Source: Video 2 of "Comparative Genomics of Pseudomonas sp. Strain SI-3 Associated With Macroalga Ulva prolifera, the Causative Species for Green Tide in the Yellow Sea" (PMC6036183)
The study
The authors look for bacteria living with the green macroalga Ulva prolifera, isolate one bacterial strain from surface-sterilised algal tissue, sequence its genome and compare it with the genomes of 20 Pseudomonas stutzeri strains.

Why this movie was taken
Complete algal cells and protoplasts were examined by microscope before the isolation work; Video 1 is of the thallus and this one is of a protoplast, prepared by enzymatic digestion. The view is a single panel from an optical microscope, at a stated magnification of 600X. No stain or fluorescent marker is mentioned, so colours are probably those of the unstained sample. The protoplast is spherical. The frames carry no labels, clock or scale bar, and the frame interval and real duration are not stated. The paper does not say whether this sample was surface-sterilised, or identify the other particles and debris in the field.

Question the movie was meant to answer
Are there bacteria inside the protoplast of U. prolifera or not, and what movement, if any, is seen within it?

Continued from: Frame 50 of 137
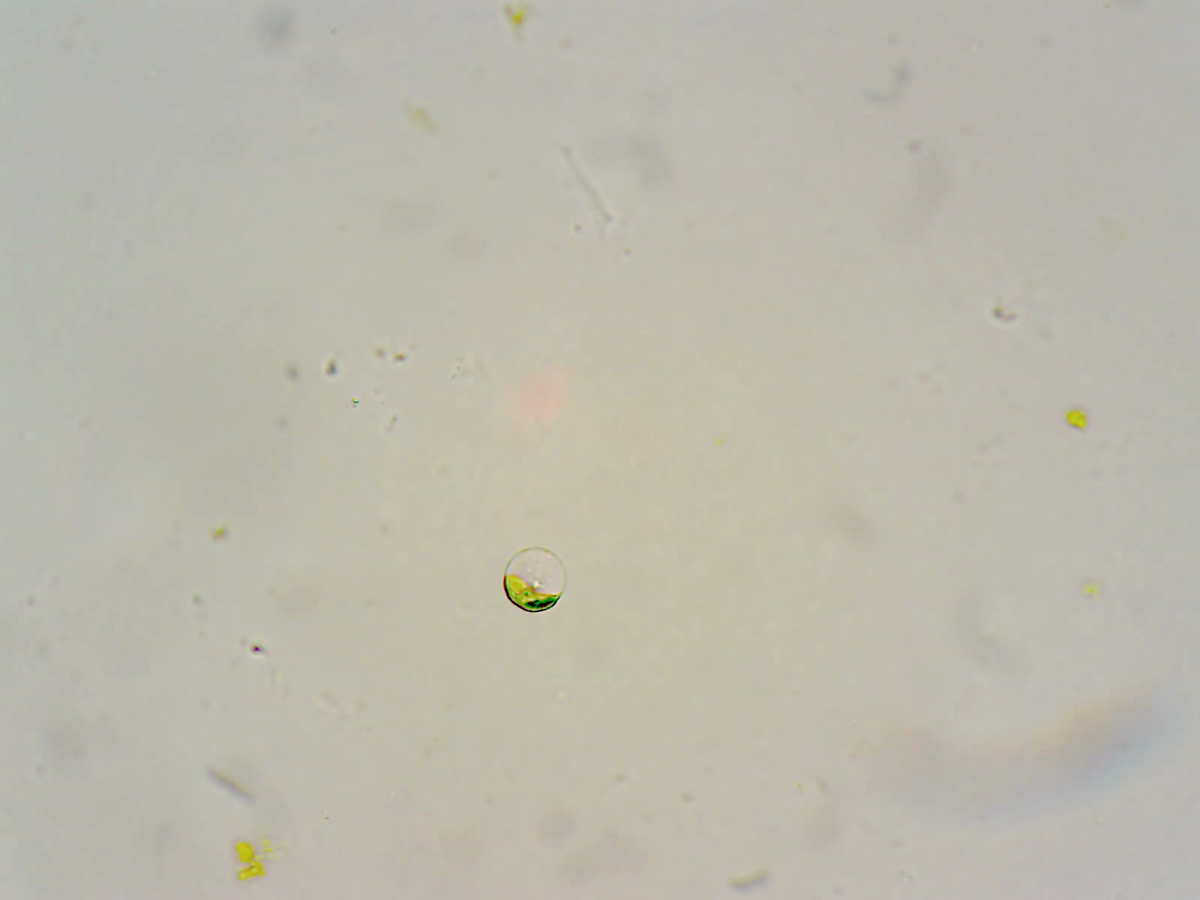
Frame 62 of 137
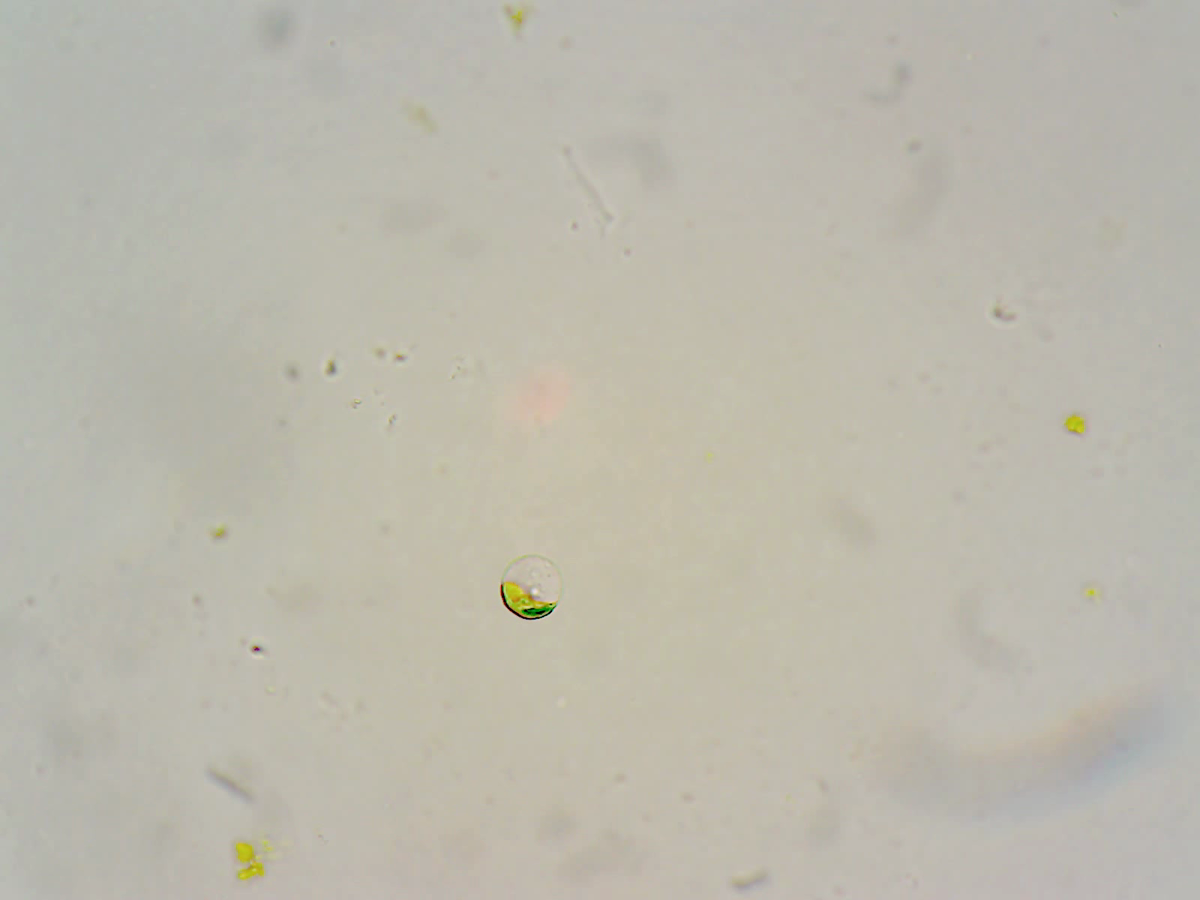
The bright body stays in the hollow of the chloroplast's cup, with almost no net displacement relative to the plastid, so the sideways step seen before did not grow into a journey. That fits either confined Brownian wandering, perhaps slowed by nearby cytoplasm, or a loose tether, and gives no support for swimming or sustained streaming. The body looks round again, so its irregular outline was probably a passing overlap or focus effect rather than a real change of shape.

Smaller inclusions again occupy a different pattern in the clear space: several dark-edged specks now lie between the body and the far membrane, where bright dots were scattered. Motion through the focal plane would explain this, but neither their paths nor their identity can be established.

The protoplast drifts steadily by about an eighth of its diameter without clear rotation. A free pigmented clump moves in a similar direction, consistent with transport by the medium. The membrane remains round and unbroken.

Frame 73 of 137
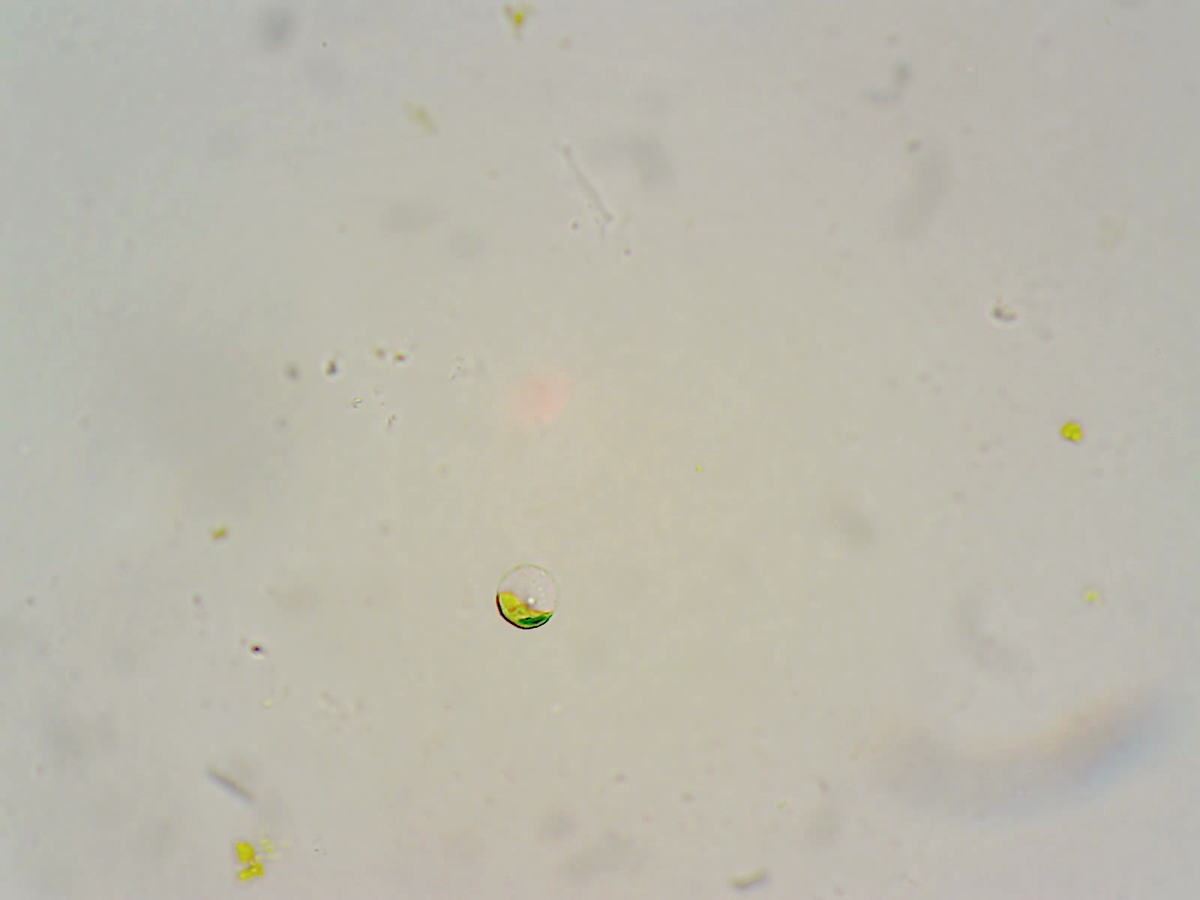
The bright body remains in the hollow of the chloroplast's cup, shifting by only about 2% of the cell's diameter relative to the plastid, while the smaller inclusions around it keep rearranging. A second interval with so little net movement makes local confinement more plausible, perhaps by cytoplasm near the plastid or a loose tether. Brownian motion alone remains possible, since a larger particle wanders more slowly and can return to its starting place.

The dark-edged specks that clustered above the body no longer form that group; several bright dots now lie on the side away from the chloroplast's raised flank, with fainter dark specks elsewhere. Changing focal depth could reverse their contrast, so their exact paths are unknown. None makes a traceable swimming run, and their identity as bacteria remains unproven.

The protoplast drifts about 17% of its diameter without clear rotation, and a free pigmented clump moves in nearly the same direction, again consistent with transport by the medium. Its membrane remains intact.

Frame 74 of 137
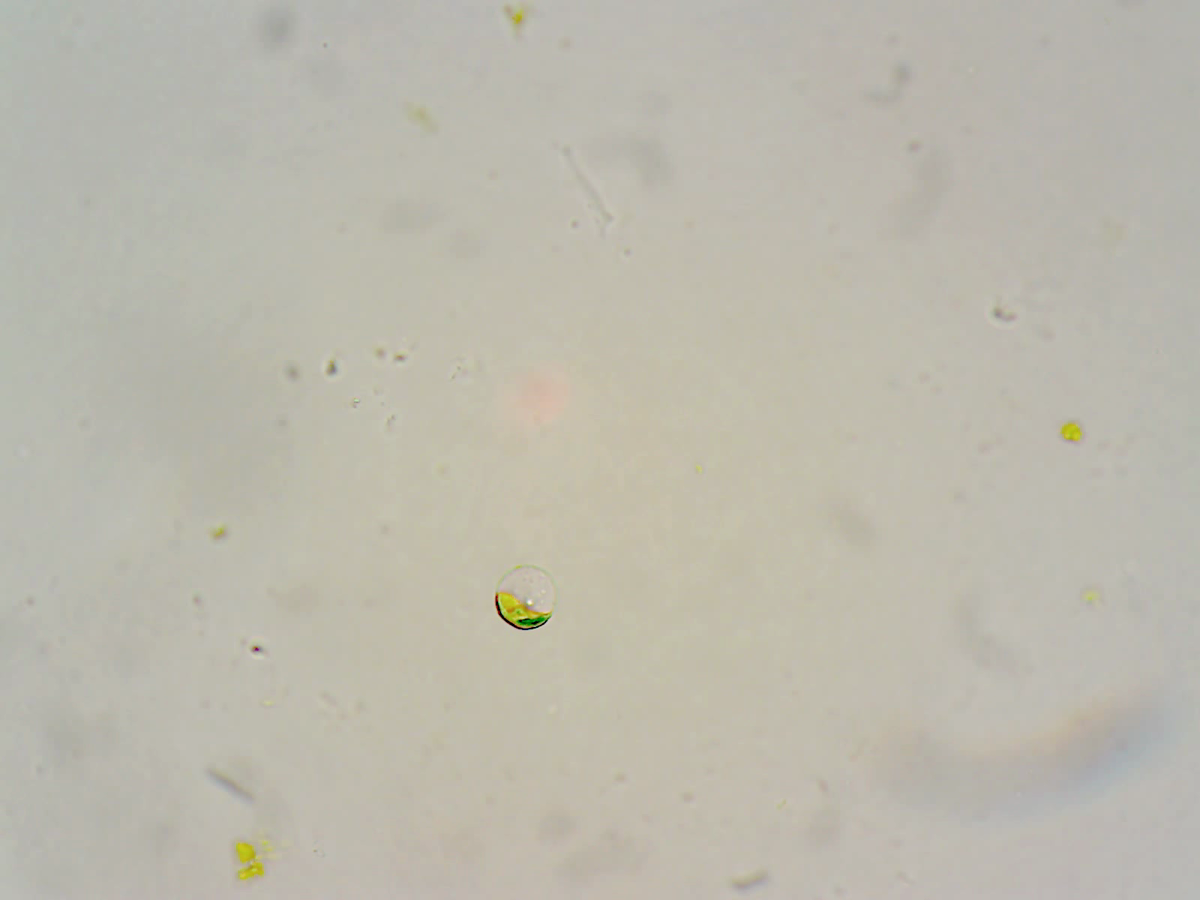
The bright body holds its place in the hollow of the chloroplast's cup over this single frame. The body, plastid and membrane shift together by about 2% of the cell's diameter, so this movement belongs to the drifting protoplast and not to its contents.

The smaller inclusions on the side away from the chloroplast's raised flank look slightly different. The loose scatter of bright dots now appears as fewer dots, with two close together, while faint dark-edged specks persist farther into the clear space. Small particles jostling in vacuolar sap could rearrange this quickly, especially if they also bob through the focal plane. However, the change is close to the frame-to-frame flicker in sharpness, and I cannot match individual dots, so it adds little to the case for Brownian motion. No particle makes a swimming-like dash, and none can be identified as a bacterium. The membrane remains round and intact.

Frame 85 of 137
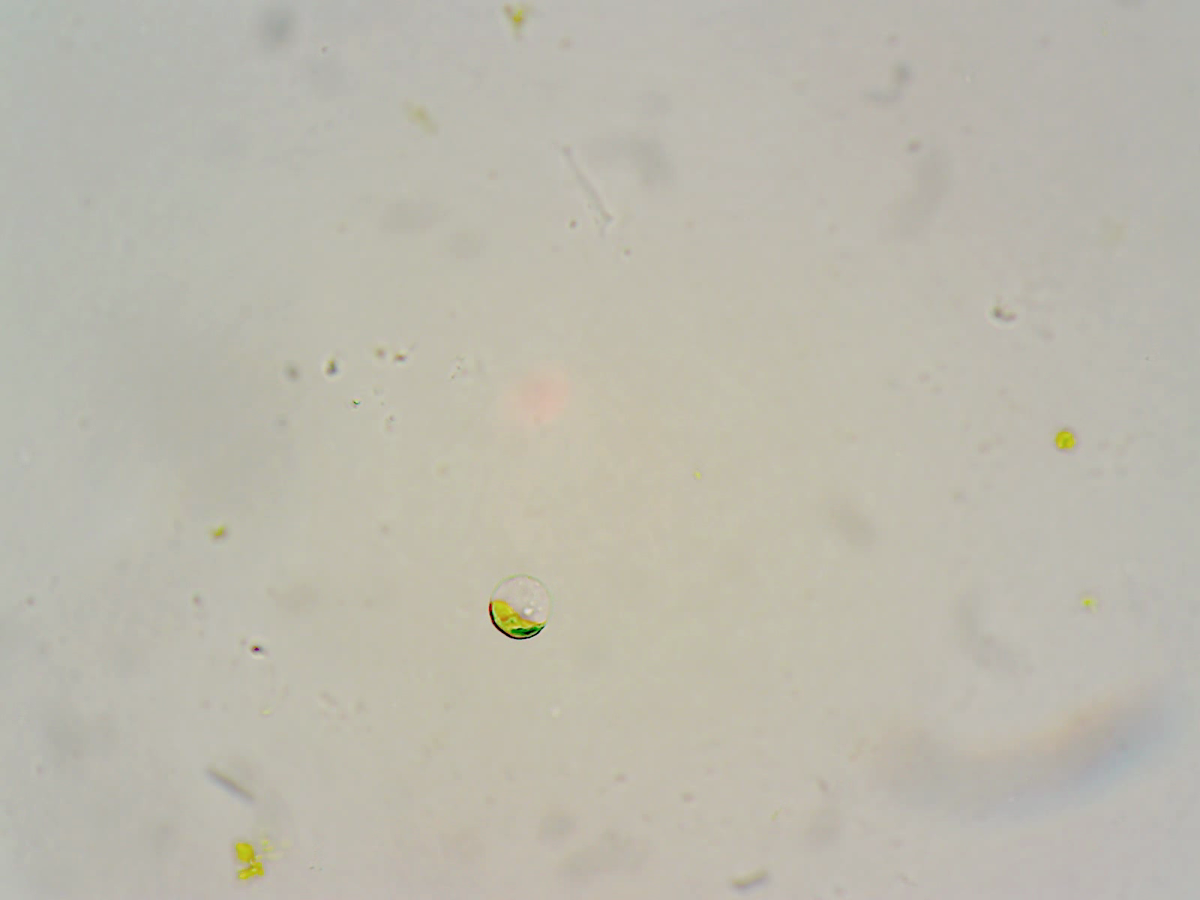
The bright body is on the move again, sliding along the chloroplast's inner edge, away from the raised flank, by as much as 9% of the cell's diameter near frame 82 before easing back to end about 6% from where it began. The plastid turns by only a few degrees against the view, so the body is moving within the cell and is not being carried by rotation. This weakens the tight confinement I suggested after the two quiet intervals. Gradual steps, pauses and reversals beside the plastid fit Brownian wandering in vacuolar sap, although a slack tether or weak local flow would still allow them. The body makes no swimming-like dash. It now looks broader and less round, perhaps through defocus or overlap with a smaller particle.

The smaller inclusions appear mainly as a few bright dots, some close to the body on its far side from the raised flank, with fewer distinct dark specks. Changing depth could explain this, and they remain unidentifiable as bacteria or granules.

The intact protoplast drifts about 18% of its diameter, and two free pigmented clumps shift similarly, so the medium is still carrying them.

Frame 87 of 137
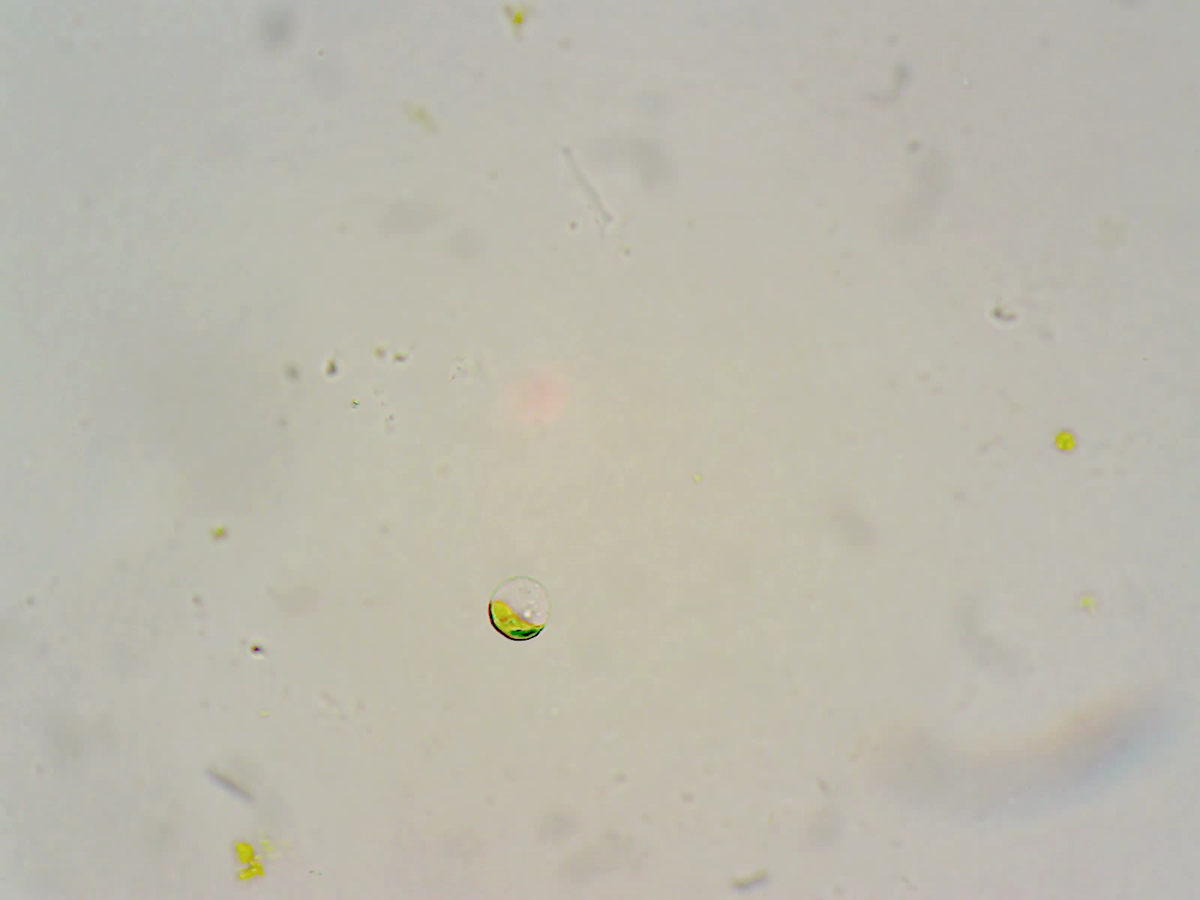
The bright body pauses beside the chloroplast, keeping almost the same place relative to the plastid over these two frames, so its last slide did not continue as a run. It looks rounder again, and a smaller bright dot now sits separately beside it, on the side away from the raised flank. The earlier broadening was therefore probably overlap or defocus, although I cannot show that this dot was the overlapping particle.

Farther into the clear space, the other dots form a slightly different pattern, with a dark-edged speck toward the far membrane. Small particles jostling in vacuolar sap and passing through focus would explain this, but so short a change is close to the flicker in sharpness. It shows neither swimming nor whether any particle is a bacterium. The intact protoplast drifts only about 3% of its diameter, without clear rotation.

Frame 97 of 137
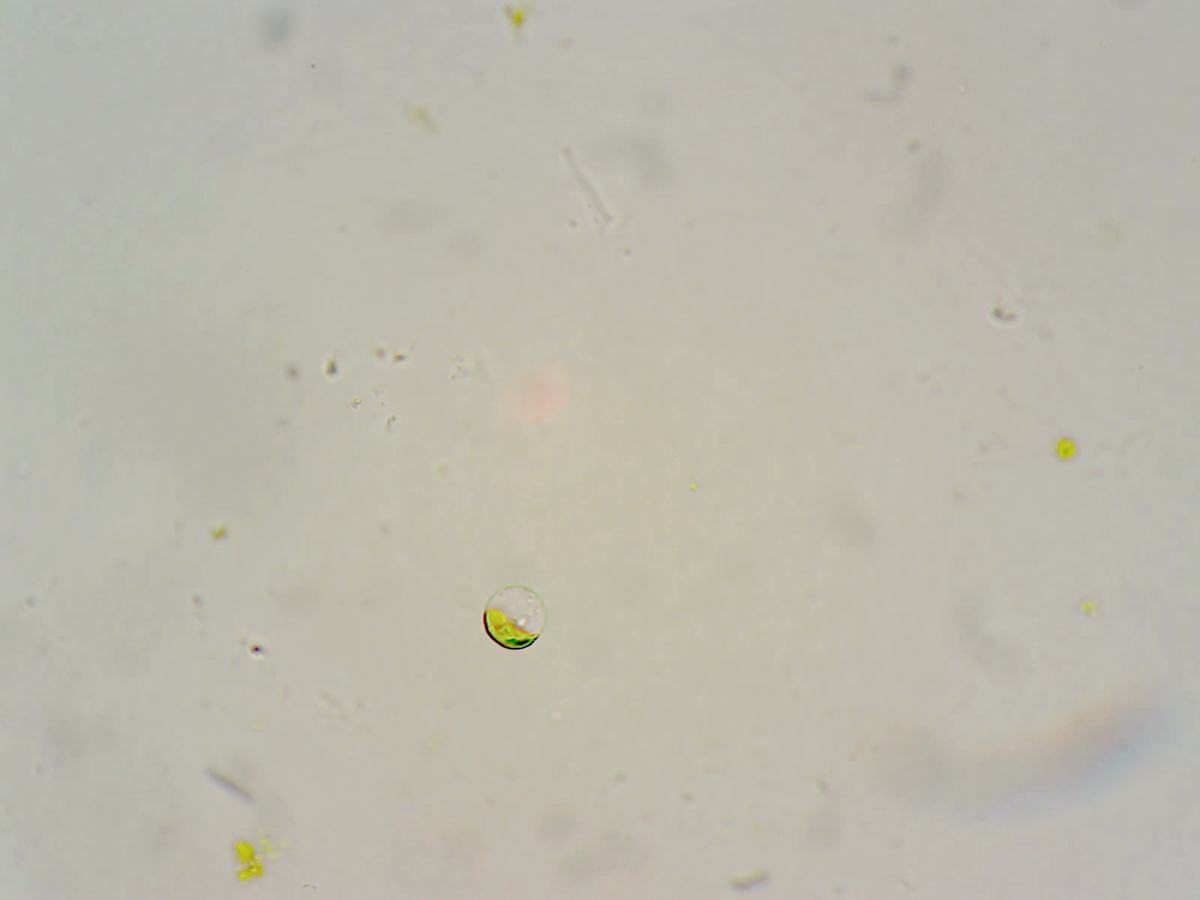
The bright body lingers beside the chloroplast's inner edge, wandering by up to about 4% of the cell's diameter and ending 2–3% from where it began. Such a wobble is small but real, since an inclusion fixed beside the membrane shifts by only about 1% per frame in the same measurement. Stop-and-start wandering near the plastid suits passive Brownian motion, but also a slack cytoplasmic tether. The body looks broader and less round at the end, probably through defocus or overlap with a small particle.

The smaller bright dot beside it is no longer distinct. Other bright dots lie along the side away from the chloroplast's raised flank, and a dark-edged speck now shows near the membrane above that flank. Most of these inclusions seem spread through much of the clear space, as expected for particles loose in vacuolar sap, but none makes a sustained swimming run or can be identified as a bacterium.

The intact protoplast drifts about 16% of its diameter with at most a few degrees of rotation, and two free pigmented clumps move in broadly the same direction.

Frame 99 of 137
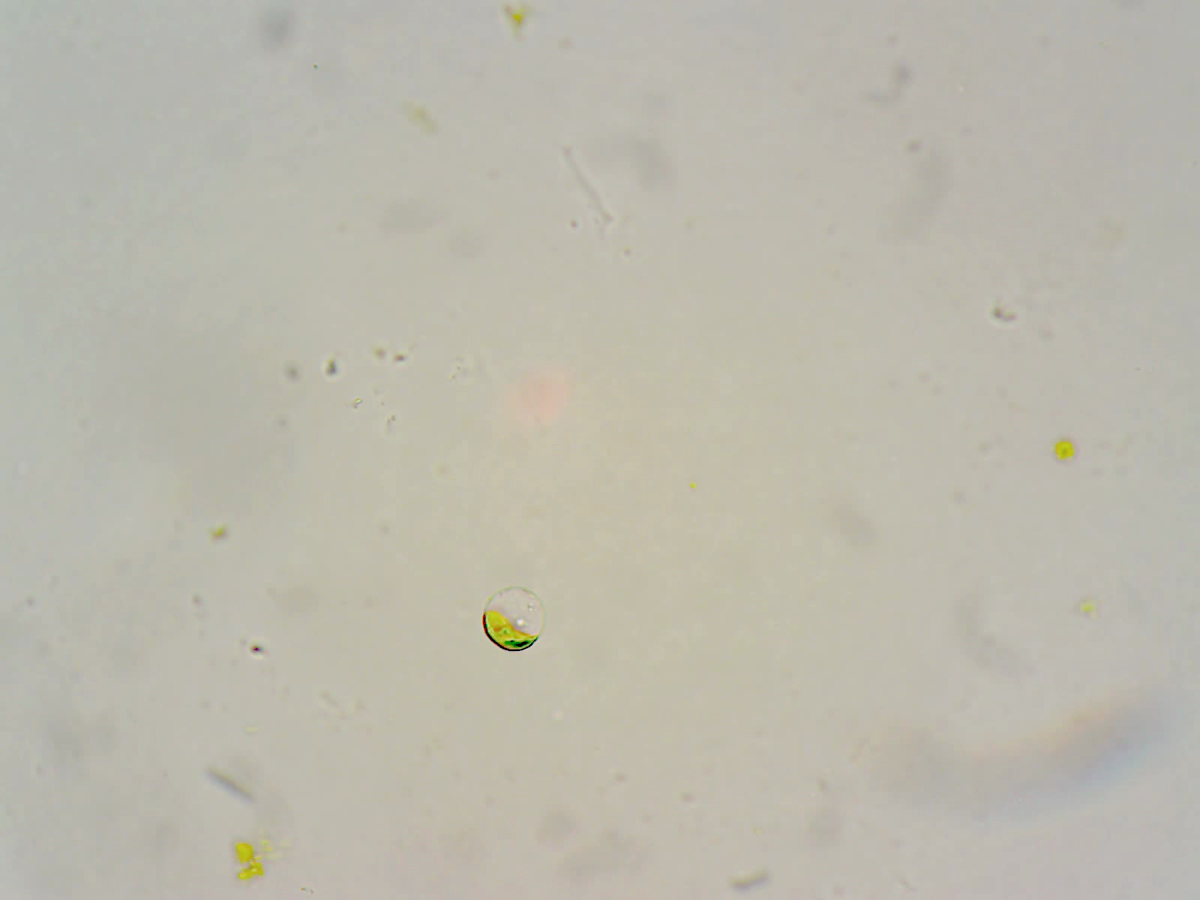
The bright body steps about 2–3% of the cell's diameter away from the chloroplast's inner rim over these two frames, an ordinary size for its restless wandering and no sign of a directed run. It looks more compact again, so its broader outline was probably a passing overlap or defocus and not a change in the body itself.

The smaller inclusions look different even in this short time. The string of bright dots on the side away from the chloroplast's raised flank is reduced to a close group with dark edges, and the speck near the membrane above that flank has faded. Small particles bobbing in vacuolar sap would lose and regain contrast this way while a larger body moves less, but the change is close to the flicker in sharpness. No particle makes a swimming run, and none can be identified as a bacterium. The intact protoplast drifts about 3% of its diameter without clear rotation.

